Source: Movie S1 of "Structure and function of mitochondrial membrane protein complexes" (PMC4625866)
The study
This is a review, not a single experiment. It covers the membranes of mitochondria and the protein complexes in them, mostly as seen by electron cryomicroscopy, and places these in the context of the whole organelle in the cell.

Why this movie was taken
The review uses it to illustrate mitochondria in a cell by light microscopy. It is a fluorescence time-lapse of mitochondria in a human endothelial cell stained with a fluorescent dye; the dye is not named. No treatment or genetic change is mentioned. There is a single panel, 198 frames of 516 by 460 pixels. The colours (dark blue, through purple and orange, to yellow-white) look like a false-colour scale for one signal's brightness, but the paper does not explain them. No other structure is labelled. Frame interval, total duration, scale and microscope type are not given, and no clock or scale bar is visible in the frames seen.

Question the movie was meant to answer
What do the mitochondria of this cell look like, and what, if anything, happens to their shape, position and connections over time?

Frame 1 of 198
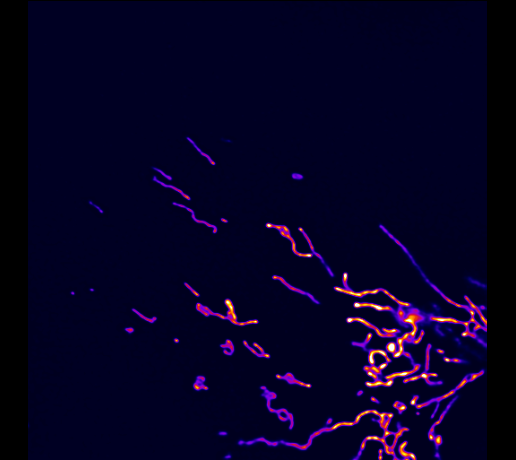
This endothelial cell keeps its mitochondria as tubules, each with a smooth outer membrane around a folded inner membrane that carries the respiratory chain and ATP synthase. In other mammalian cells, kinesin and dynein haul them along microtubules, mitofusins and OPA1 fuse them, and DRP1 divides them; the balance sets their length and connections and lets them share contents. The movie asks how far this untreated cell remodels that population over time.

At the start, the population is neither one continuous network nor wholly fragmented. Long, branched and looped tubules crowd into one region, probably near the nucleus, which is unlabelled. Toward the presumed periphery, separate threads and a few dots lie far apart, many roughly parallel and pointing back to the crowded region, as expected if they lie along radial microtubules. Some tubules carry small rings or swellings, which could be real loops, or one tubule folded over itself.

The dye stains the crowded mitochondria more strongly than most peripheral ones. That could mean higher membrane potential, if the dye responds to it, but thicker or overlapping tubules, or better focus, would do the same; the blurred patch in the cluster probably lies partly out of focus. One frame cannot show movement, fusion or fission.

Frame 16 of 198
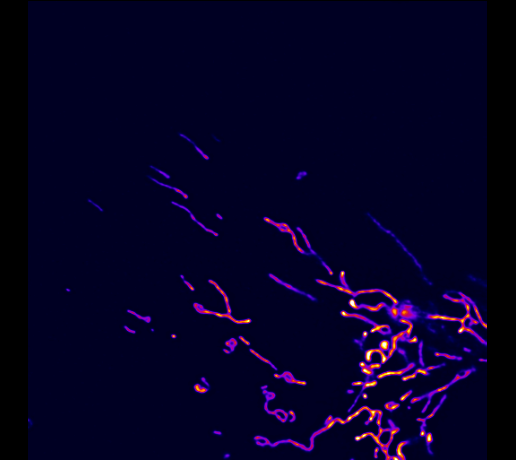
The mitochondria remodel one by one while the overall layout holds, so motors and the fusion–fission machinery are probably acting locally. Early on, the long outer thread loses its apparent link to the crowded region. It shifts toward the presumed periphery, leaving a free tip on the tubule it seemed joined to. That fits fission followed by microtubule transport, although two overlapping tubules sliding apart would look the same. Nearby, a ring-bearing tubule's bright end meets a neighbouring thread and stays attached as a Y, a candidate fusion, though no mixing of contents shows. Two tips in the cluster also meet but soon part, so contact alone does not secure lasting union.

Farther out, a branched mitochondrion unfolds its short, thick arm into a long, thin one, and two side-by-side threads slide nearly end to end. The long basal tubule's tip curls back into a ring, showing that at least some rings form by folding. General dimming is more likely bleaching or focus drift than lost membrane potential.

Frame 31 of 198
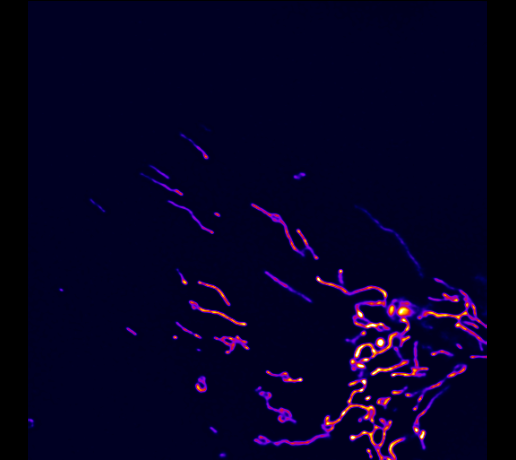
The cell is exchanging mitochondrial connections rather than moving steadily toward fragments or a continuous network, probably through roughly balanced fusion and fission. The two tips in the cluster that had parted meet again and hold as a continuous hairpin, a stronger fusion candidate that shows a failed contact can be retried. The faint thread below them reaches the basal tubule and becomes a bridge to the cluster.

Losses accompany these gains: the branched outer mitochondrion sheds its long arm at the junction, as DRP1-driven fission could do, although release of two crossing tubules remains possible.

Transport runs both ways, consistent with opposing motors. The threads beside the outer ring quickly move outward and meet it, and the ring opens into a branched tangle. Farther out, a thread's swollen end draws out as it travels inward, past a nearly stationary dot, so movement is selective. The earlier candidate Y fusion remains unproven: its inner limb shortens and its junction is now faint.

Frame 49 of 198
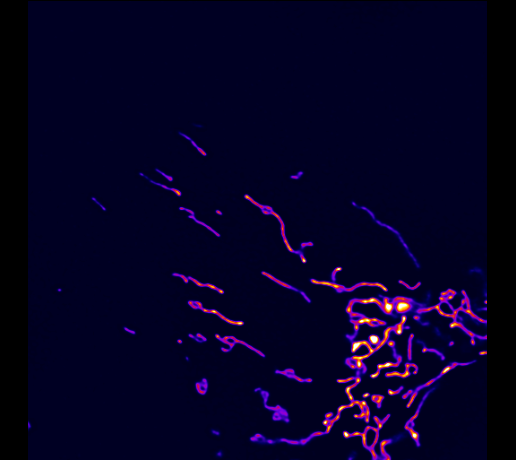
The mitochondria keep swapping partners, and several contacts prove brief or are retried. In the cluster, the hairpin opens where its limbs met: the upper limb's bright tip curls free for a few frames, then settles back onto the lower limb by about frame 42 and stays there, looking continuous, as that limb straightens. It remains a fusion candidate, but its reopening shows that a joined look can be undone, and touching alone would look the same. The branched tubule just outside withdraws its inner end from the blurred patch of the cluster and carries its short side branch along, as one mitochondrion with a real junction would.

The candidate Y is strengthened: its thread bends and swings while its base stays at the ring-bearing tubule's end, leaving a short side branch, although dye mixing is still unproven.

Farther out, a thread kinks and resolves into two pieces whose ends overlap, so it was either cut by fission or was always two abutting tubules. The branched tangle gathers back into a ring and sends a long tail toward the cluster, probably pulled by a motor along a microtubule; the small thread beside it breaks into dots, then appears as a loop. Overall layout and abundance hold, so remodelling still shows no net drift toward fragmentation.

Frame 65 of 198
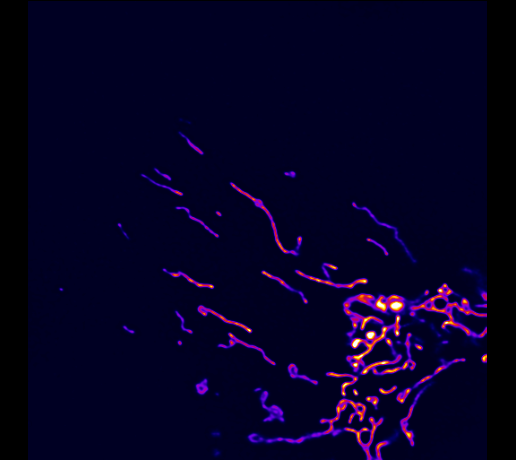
The cell's mitochondria keep travelling both ways and repeatedly unfold rings, so many rings look like temporary folds. Three ring-bearing outer mitochondria and the faint outermost thread shift toward the cluster, while the long ring-bearing tubule slides outward, probably drawn by opposing motors. As it goes, its ring tightens to a knob and its end fork becomes a hook. One arm moves with the tubule, further supporting a real membrane junction there, though the other shortens. The small loop farther out unfolds into a thread, confirming that it was not a stable closed ring.

The long tail from the former tangle stretches to the end of a ring-bearing mitochondrion near the cluster at about frame 51, but is clear of it one frame later, so reaching a neighbour need not lead to lasting union. Two pairs of outer threads lying end to end now look continuous, as mitofusin–OPA1 fusion would produce, but close abutment remains possible. The hairpin in the cluster holds, whereas the bridge from the basal tubule to the cluster now appears interrupted.

A short thread at the cluster's edge probably moves outward, fading, then brightening beside the long faint thread. This fits refocusing as well as changing potential. Gains and losses still roughly balance.

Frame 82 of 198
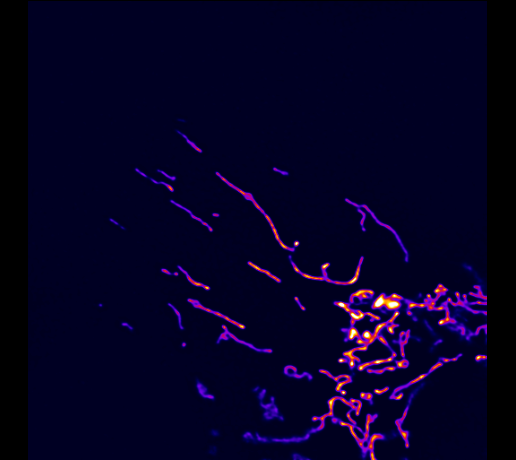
The mitochondria are dividing and joining in the same stretch of cytoplasm. Beyond the cluster, one thread thins and dims at a point nearer its inner end, then parts there by about frame 75; the longer piece moves outward while the short inner piece stays behind. Pre-thinning followed by separation is the best fission candidate so far, probably DRP1 constriction, perhaps aided by motor pull. Another outer thread also breaks into pieces, so apparent continuity of end-to-end threads does not prove stable fusion.

Meanwhile, the short thread that left the cluster reaches the long faint thread and stays on as a side branch. This contact persists, as fusion would predict, but attachment without mixing remains possible. The side branch that a nearby tubule has carried since the start straightens from a hook into an upright stub; the mitochondrion is refolding its own arm, not gaining a partner. That tubule's inner end then quickly turns and extends an arm away from the cluster, probably pulled along a microtubule.

The ring-bearing tubule continues outward as its remaining hook shrinks to a dot, weakening the case for a lasting Y junction. A far ring abruptly opens into a short rod, and a peripheral dot, still at first, travels inward.

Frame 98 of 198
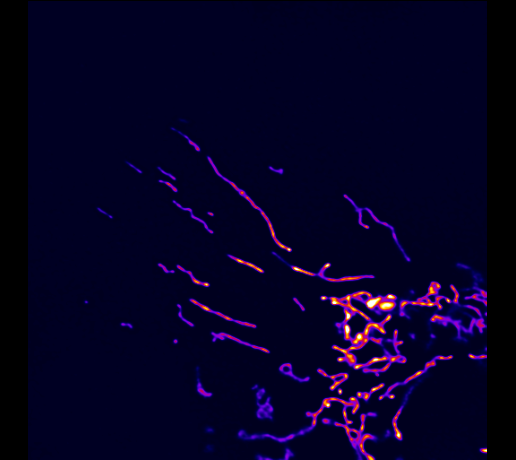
The mitochondria are exchanging partners and unfolding while their overall distribution holds. On the long faint thread, the outer segment parts from the main thread but continues into the side branch that joined earlier. That order fits fusion, then DRP1-type fission on the other side of the junction, a way to swap segments, though crossing tubules could mimic it.

The long ring-bearing tubule corrects my Y-junction reading: the dot beside its inner tip becomes a hook, then quickly straightens into that tip, so by now it was probably the tubule's own curled end. Its knob also flattens as its outer end advances, and a neighbouring ring unfolds into a plain thread.

The tubule with the standing branch swings its inner arm down, extends it, briefly retracts and extends again, while its outer end draws into a thin, faint strand. This suggests pulling by motors at both ends; thinning alone could explain the dimness. The branch moves with it throughout, as part of the same branched mitochondrion would. Farther out, another thread splits and its outer piece moves away, and a peripheral dot, long still, jumps outward.

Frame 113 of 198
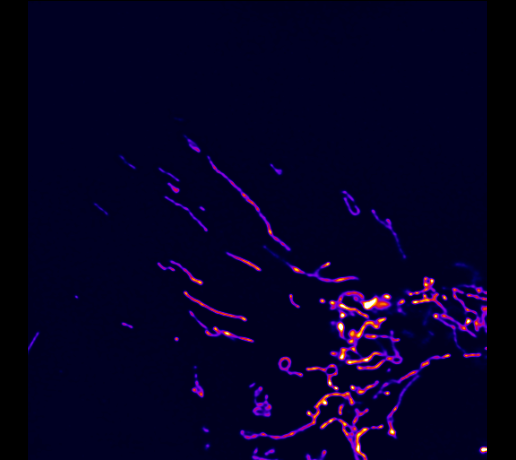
The mitochondria go on separating and sliding, and one thin tubule grows quickly from the far part of the cluster toward the short thread nearby. It reaches that thread's end, as motor pulling along a microtubule could do; kinesin-1 draws out such thin tubules in other cells, but a contact here is not yet fusion.

The long faint thread briefly touches its outer segment again, then the two separate clearly. The freed piece bends its inner end into a hook while the main thread draws inward and gains a small fold, so the two now behave as separate mitochondria.

Beside the ring-bearing tubule, a short thread slides inward and crosses it, its tip protruding beyond before curling back. That shows how crossing can imitate a branch. By contrast, the standing branch still holds as its parent shifts outward, its outer strand extending and its inner arm withdrawing.

Another mitochondrion enters from beyond the field, perhaps from a neighbouring cell. Sharper tubules near the base probably reflect refocusing.

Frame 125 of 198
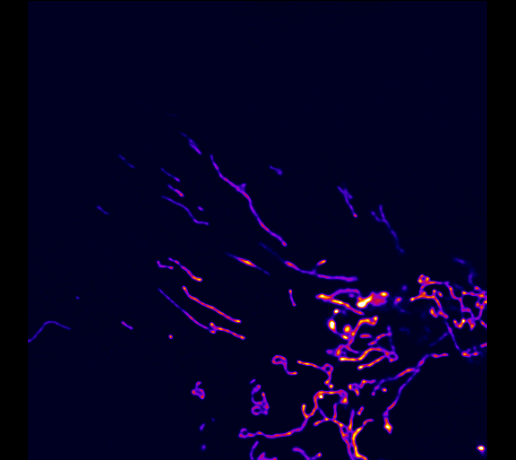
The mitochondria are being drawn out from their ends while some contacts hold and others weaken. One short outer thread stretches both ways, leaving a thick, bright middle between two thin strands. Opposed motors pulling its ends could do this, with the matrix left pooled in the centre. The thread that crossed its neighbour reverses: after a brief pause in a folded shape, it extends quickly outward while its inner tip stays near the neighbour's end. The incoming mitochondrion first retreats, then advances in a rapid burst and bends.

The thin tubule from the far cluster stays in contact with the short thread even as that thread becomes beaded and shifts, which strengthens the fusion candidate, still without proof of mixing. A dot beside the cluster quickly becomes continuous with a tubule's projecting tip and remains so, another candidate. Conversely, the standing branch's base fades to a gap, so its junction may be constricting for fission, or may only have been a contact. The freed outer segment unbends its hook.

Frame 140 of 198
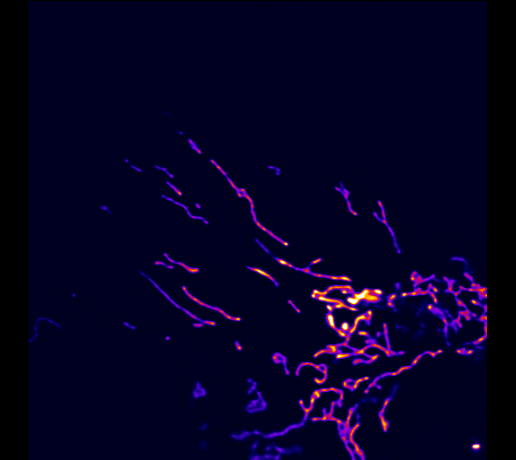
The mitochondria are now losing several contacts, though not all. The thread that had crossed its neighbour keeps extending outward while the neighbour's bright inner tip pinches away as a small body, which travels quickly inward. This fits DRP1 fission followed by transport along a microtubule. Near the base, a long side arm parts at its junction at about frame 129 and stays clear of the still-continuous parent, another fission candidate, although release from a crossing is possible. The thin tubule from the far cluster folds back and no longer appears to reach its partner, weakening my fusion reading.

The standing branch corrects my suspicion of imminent fission: its base gap widens briefly, then closes, so the link probably dimmed or reformed.

The thread drawn out at both ends loses its outer strand as the bright region moves to that end. Its thin inner strand reaches a nearby short rod for about frames 136–139, lets go, and the thread recoils into a short, curved rod with more even stain, suggesting that released tension redistributed its contents. A motor-drawn tubule can thus touch a neighbour without a lasting join. The ring-bearing tubule beside the base bends into an arch. Since the cluster sharpens while basal outer mitochondria blur, their contrasting brightness probably reflects focus rather than potential.

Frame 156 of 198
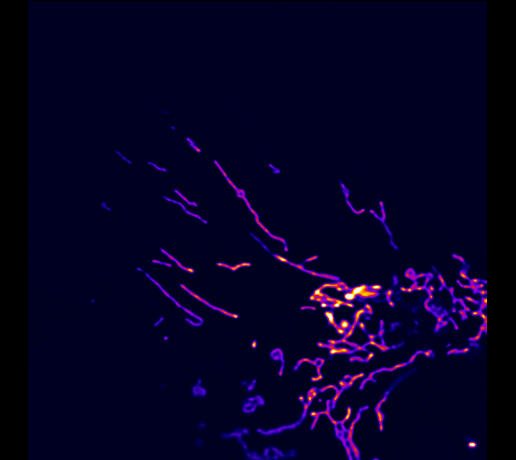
The mitochondria trade connections again, with new contacts roughly matching losses. Far out, a short thread slides inward until its tip meets a nearly still dot; the two then look like one thread, a new end-to-end fusion candidate. The inner end of the tubule bearing the standing branch bends down to the cluster's upper edge and seems to stay in contact, while the branch itself hangs on by a faint base.

Near the base, the ring-bearing arch stays whole, but the broader arch beside it thins to an apparent gap late on: one side is a small curled ring, while the other now seems joined to a neighbouring hooked mitochondrion, perhaps a partner swap. The blurred basal tubule also separates into two pieces, fitting fission, although the outer piece is out of focus.

The rod left after the stretched thread relaxed travels outward, lengthening with its stain spread along it, so motors probably still pull it. A short rod turns and reaches the cluster's edge without clearly joining. The long tubule's ring opens and tightens again, as a flexible fold might, and the visiting mitochondrion quickly leaves the field.

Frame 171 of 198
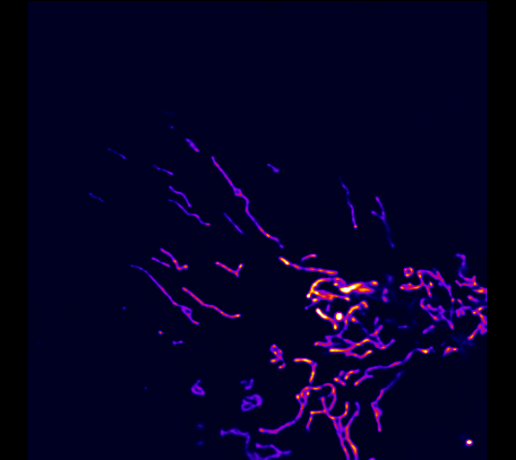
The mitochondria keep dividing, travelling and refolding, again without a net shift toward fragments or one network. The thin outer strand of the branched tubule finally parts from it and moves outward as an independent thread, fitting DRP1 fission at a long-stretched site followed by microtubule transport. The same tubule's inner end withdraws from the cluster, so that contact was temporary, and its standing branch now shows a gap at the base.

Near the cluster, a bright small body lingers, then moves quickly into a neighbouring ring, which becomes a beaded tangle: a candidate fusion, or just collision and collapse.

The basal arch corrects my partner-swap reading: it soon looks continuous again and separate from its neighbour. The break in the basal tubule persists, strengthening fission there.

Several ends refold: the outer hairpin opens, then leaves a small loop along its thread, while a short rod's end forks, straightens and bends again. A peripheral dot runs rapidly inward, then nearly stops, as intermittent motor transport would produce.

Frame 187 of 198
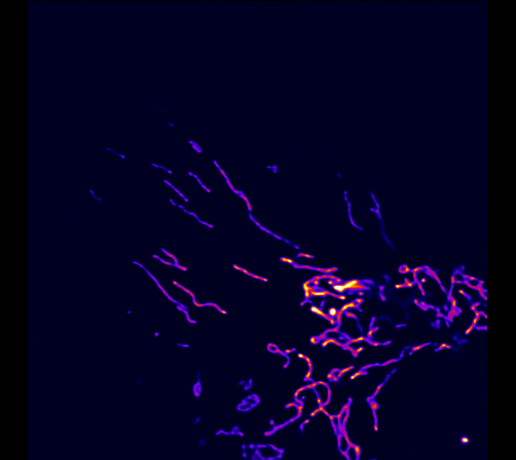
The mitochondria keep running both ways along what are probably microtubules while joining only selectively. One outer thread stays put, then runs quickly outward and slows, while the short forked rod first straightens, then jumps toward the cluster: pause and run, as intermittent motor pulling would give.

The beaded tangle beside the cluster corrects my suggestion of collapse, because it reopens into a ring with a tail. That tail meets the neighbouring short tubule, appears continuous for a while, then shows a gap again. This resembles the "kiss-and-run" fusion described in other cells, though touching alone would look alike. By contrast, a ring in the far part of the cluster joins the adjacent tubule and stays joined, a better fusion candidate. Two outer threads now form a Y, still possibly a crossing.

The long tubule's ring opens as its inner end advances toward the cluster; an abrupt narrowing beyond it could be stretching or early constriction. The standing branch's base looks continuous again, so the gap did not mark completed fission.

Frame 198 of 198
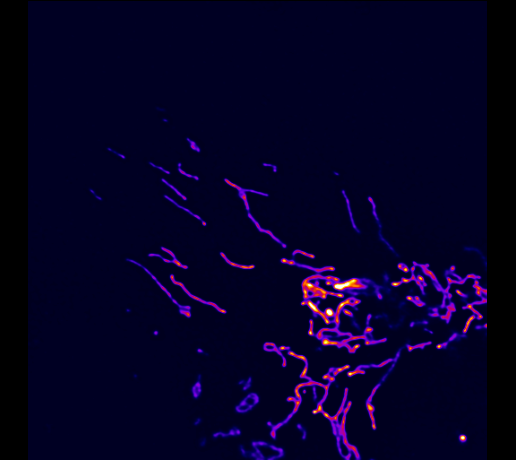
The mitochondria end the movie still exchanging partners, with no net shift toward fragments or one network. Beside the cluster, the thin side arm that had parted from its parent tubule extends and meets it again near frame 195; the parent then loses its inner piece just beyond that point, leaving the arm continuous with the outer part. Contact followed by parting on the other side resembles fusion then DRP1-type fission, the clearest late candidate for a segment swap, though crossing tubules could mimic it.

I was wrong that the ring in the far cluster stays joined: it separates, then collapses into a small body. The standing branch and the Y of outer threads persist. Near the base, the broad arch's inner strand shortens to a detached stub and two limbs closed at their tip part.

The long outer thread first opens a small loop, then abruptly retracts its outer end as a side arm projects. The arm probably unfolded from the loop under motor pull. The rod that jumped toward the cluster bends and returns outward, consistent with opposing motors. Dye mixing remains unshown, so no fusion is proven.

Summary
This endothelial cell maintains its mitochondria as a crowded, partly branched cluster plus separate outer threads, many roughly aligned as though on radial microtubules (frame 1). Motors probably pull individual mitochondria in both directions while fusion and fission change their partners. No time interval is given, so times are frame numbers.

Between frames 1 and 49, outer tubules unfolded and apparent links broke or formed; a hairpin in the cluster joined, opened and joined again. Around frames 70–75, a thread thinned and then parted, the best early fission candidate. By frame 113, the long faint thread had separated from its outer segment, which had joined a side branch. Around frame 125, a thread was drawn out at both ends; it briefly touched a neighbour near 136–139, then relaxed. A side arm left its parent tubule near 129 and met it again near 195. From frame 156 to 198, the long outer thread's ring changed and gave way to a projecting arm. Throughout, gains and losses of contacts roughly balanced, while the whole cluster crept outward.

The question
The movie answers the question partly. Shape and position are clear: the mitochondria are mostly tubules, some branched or ring-bearing, with a few dots (frames 1 and 49). They bend, unfold, stretch and travel both ways at different speeds (frames 82–140 and 187–198). Separate pieces rise only modestly, from about 38 to about 45, while their typical length does not fall and more mitochondria come into view, so there is no net conversion to fragments or one network.

Connections are less certain. Thinning before separation near frames 70–75 and the thin strand parting by 171 support fission. One tubule carries a side branch from frame 1 to 198, with a sometimes faint base: a long-lived branch, not a fusion seen happening. The best fusion candidates are the short thread that joined the long faint thread (frames 65–113) and the rejoined hairpin. However, several apparent junctions proved temporary, and crossing tubules can mimic joining. Without visible mixing of contents, no fusion is proven; brightness cannot establish membrane potential.

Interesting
First, the cluster shifts steadily toward the outer mitochondria, by about an eighth of the field's width over the movie, while some outer threads and basal loops move less than a tenth as far (compare frames 1, 113 and 198). Simple stage drift therefore cannot explain it; the cell body or nucleus may be advancing. I am confident of the shift, not its cause. Labelling the nucleus, microtubules and cell edge would test this.

Second, some mitochondria near the base appear as hollow loops by frames 156–198. One of them had been a ring, opened into a rod near frame 72 and rounded up again by about 125, so that one was a fold then. Its larger neighbour, hollow from about 140, could be a closed "donut", a form reported in other cells under oxidative or metabolic stress but also without damage (reviewed in PMC12162348). My confidence is low because this area is blurred. Three-dimensional imaging at different light doses, with a potential dye, would help.

Third, a contact on one side followed by parting on the other recurs (frames 65–113 and 187–198), the second time after a side arm returned to the tubule it had left. The cell may exchange mitochondrial segments, perhaps because fission follows fusion nearby; in HeLa cells, fusion-then-fission and fission-then-fusion pairs outnumber repeats of the same event (PMC3359327). My confidence is moderate to low. Photoactivated matrix GFP with labelled DRP1, repeated after mitofusin or DRP1 depletion, would distinguish exchange from crossing.

